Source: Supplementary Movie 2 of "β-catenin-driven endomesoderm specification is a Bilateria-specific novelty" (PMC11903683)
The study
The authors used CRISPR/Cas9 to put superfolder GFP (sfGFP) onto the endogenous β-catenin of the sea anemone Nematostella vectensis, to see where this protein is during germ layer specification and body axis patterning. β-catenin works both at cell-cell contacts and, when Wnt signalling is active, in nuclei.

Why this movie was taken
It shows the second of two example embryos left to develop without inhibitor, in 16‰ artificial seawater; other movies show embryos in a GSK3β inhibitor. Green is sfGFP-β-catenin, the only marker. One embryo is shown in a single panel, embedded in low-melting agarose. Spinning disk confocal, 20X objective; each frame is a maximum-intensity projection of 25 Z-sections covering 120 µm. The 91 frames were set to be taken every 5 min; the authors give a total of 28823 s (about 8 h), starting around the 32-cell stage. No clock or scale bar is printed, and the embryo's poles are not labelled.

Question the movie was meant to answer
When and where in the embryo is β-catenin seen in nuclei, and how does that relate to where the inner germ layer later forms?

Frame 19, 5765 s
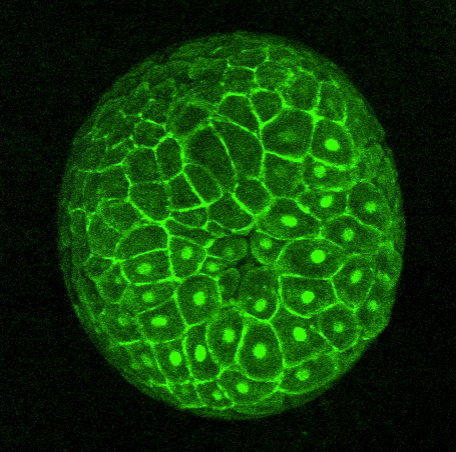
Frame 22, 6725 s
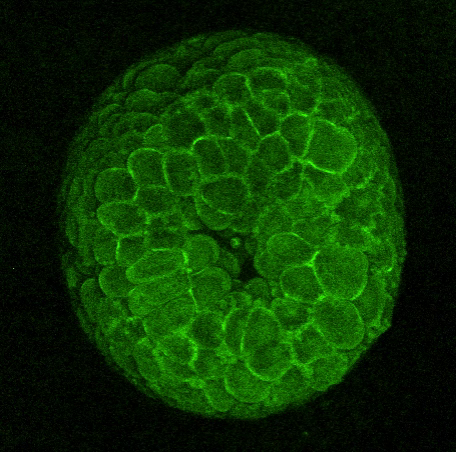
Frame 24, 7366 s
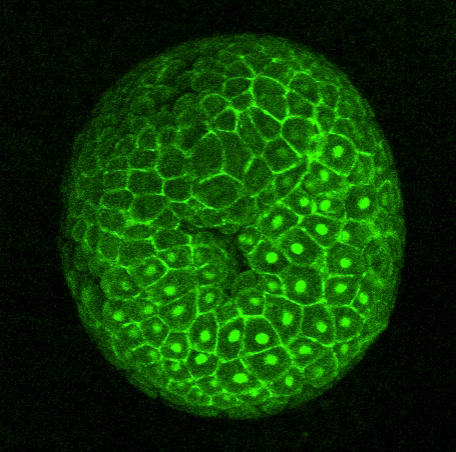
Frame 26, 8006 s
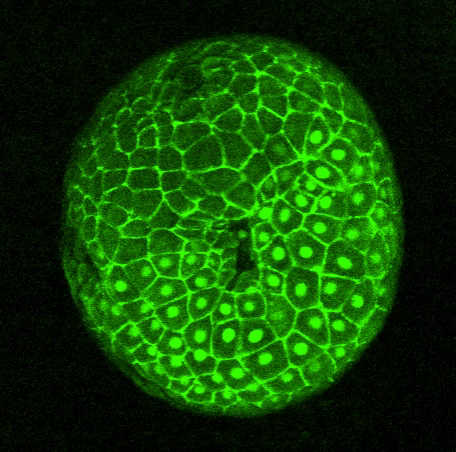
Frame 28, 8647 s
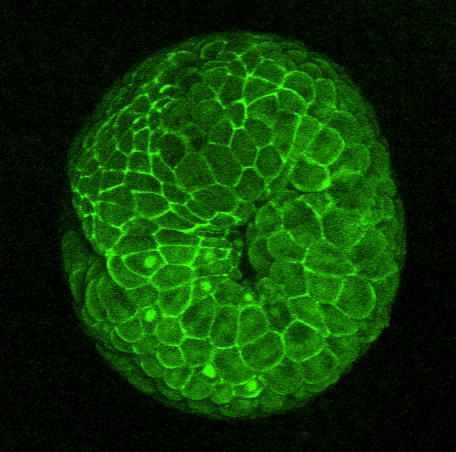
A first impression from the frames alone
Early nuclear β-catenin lies on the side opposite the probable inner-layer plate. Seen: from frame 19 to about 42, strong nuclear signal recurs after each mitosis in one broad territory. From about frame 73, small, β-catenin-rich apical surfaces gather on the other side. Established: in many bilaterians nuclear β-catenin marks endomesoderm, and in Nematostella the animal pole gastrulates. Inference: the plate arises mainly from cells without visible early nuclear β-catenin, so early stabilisation would mark future outer layer. This is probably the study's own point, but it is the movie's strongest content.

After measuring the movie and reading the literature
Early nuclear β-catenin sits opposite the gastrulation site
In two of two untreated sea anemone embryos filmed, β-catenin fills nuclei in one region during each early cell cycle, and the patch that later tightens before folding inward forms on the other side, almost wholly from cells whose nuclei looked dark; this is the source paper's own headline result.

The question was whether the cells with early nuclear β-catenin lie opposite the later inner-layer plate. What could not be tested comes first: the movie has no fate marker, shows no clear invagination by its last frame, and my tracking follows tissue, not single cells through division.

Within those limits the answer is yes. Interphase nuclei light up in one broad territory below and beside a gap in the sheet, fade in mitosis and return each cycle from about frame 13 to 41; by frame 50 none is visible. From about frame 73 cells above and left of the gap shrink their apices into a dense patch. Two methods connect the stages. Followed forward by block matching, 4 of 86 positive nuclei at frame 33 end inside the late patch, whereas 58 of 66 points far from any positive nucleus do. Followed backward by optical flow, the patch spreads over the dark side; in frames 28-35 it holds 28 of 427 detections against 176 expected, and a rotation test is lowest at the true angle and highest at 180 degrees. Crops show most hits deep inside the patch are cell corners; genuine nuclei sit near its rim.

The second untreated embryo agrees: 4 of 63 nuclei against 39 of 60 distant points, and its patch begins to indent. Its frames 16-20 do not agree (39 detections, 31.3 expected), where nuclei are faint and corners confuse the detector. In the main movie, too, uncorrected overlap shows no depletion in frames 16-20. In both inhibitor embryos nuclei light across the visible face and no patch forms, though one of them, slower, differs little from the second untreated embryo in early coverage.

So the plate arises mainly from cells without visible early nuclear β-catenin in these two embryos. That β-catenin represses mesoderm is the authors' inference from perturbation, not something the movie shows. 'Future outer layer' is too broad: ectoderm next to the mesoderm becomes endoderm and goes inside.

None of this is new. It is the paper's title result, in Fig. 2a-o, Fig. 3b and Supplementary Figs 5 and 8, stated for ten of ten embryos. The nearest other paper builds on it; an older one, using injected β-catenin:GFP, placed nuclear protein at the animal pole. Whether a one-cell rim of positive cells joins the patch is below my accuracy. Interest is low.

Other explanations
1. Focus, curvature or display scaling hides nuclei. For: left edge is dim; projection covers one face. Against: sharp junctions with dark interiors in the same cells; S1 shows it in another orientation; nuclei across the face under inhibitor. About 2%.
2. Cell-cycle phase: dark cells are just in mitosis. For: division does erase the signal, and detection counts fall to 0-8 between cycles. Against: region stays dark from frames 19 to 41, about 2 h at 5-min sampling; fixed interphase ERG cells lack signal. About 2%.
3. Early-positive cells move into the plate. For: real positive nuclei lie within about one cell of the tracked edge, and 4 of 86 and 4 of 63 end inside the hull; a convex hull also includes non-patch rim. Against: the other 82 and 59 do not. As main source 2%; for a few rim cells it cannot be excluded.
4. The patch is wound closure, not plate. For: in this movie it abuts the gap and does not visibly sink. S1 also had a crevice, at the upper edge of the negative side, frames 30-42. Against: the S1 crevice is closed by frame 60, before the patch forms lower down and indents; authors followed these cells into the plate. About 3%.

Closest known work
PMC11903683 (opened; the source): the same finding in the same movie, plus marker and maternal tests. Nothing is left as new except my counts.
PMC12381260 (opened, passages), nearest other paper: mesoderm specified at the animal pole in the β-catenin-negative domain; MAPK activates and β-catenin represses mesodermal genes; Notch induces adjoining endoderm. Same spatial relation; uses expression and perturbation, and cites the source for the knock-in localisation.
PMC4874479 (opened, passages): antibody shows a bounded area of weak nuclear β-catenin at 6-8 hpf, and morphants express oral-most markers everywhere; no placement opposite gastrulation in passages read.
PMC3531958 (opened, passages): the contrary claim, from injected β-catenin:GFP mRNA, of nuclear signal in animal-pole presumptive endomesoderm before gastrulation.
PMC8241978, PMC9720753, PMC3035026 (not opened; abstract openings only): related Nematostella patterning.

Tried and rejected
Three detectors fired heavily on cell corners and a stricter ring test still did; discarded. A one-lobe patch threshold gave no depletion, replaced by a convex hull of all bright lobes. A check returned a picture but no numbers; repeated in checks. Detection threshold was set separately for the main movie (65) and the others (45) because of brightness, so counts are not comparable between movies. The claim that S1's patch formed 'away from any comparable hole' was checked and narrowed: S1 has an early crevice that closes.

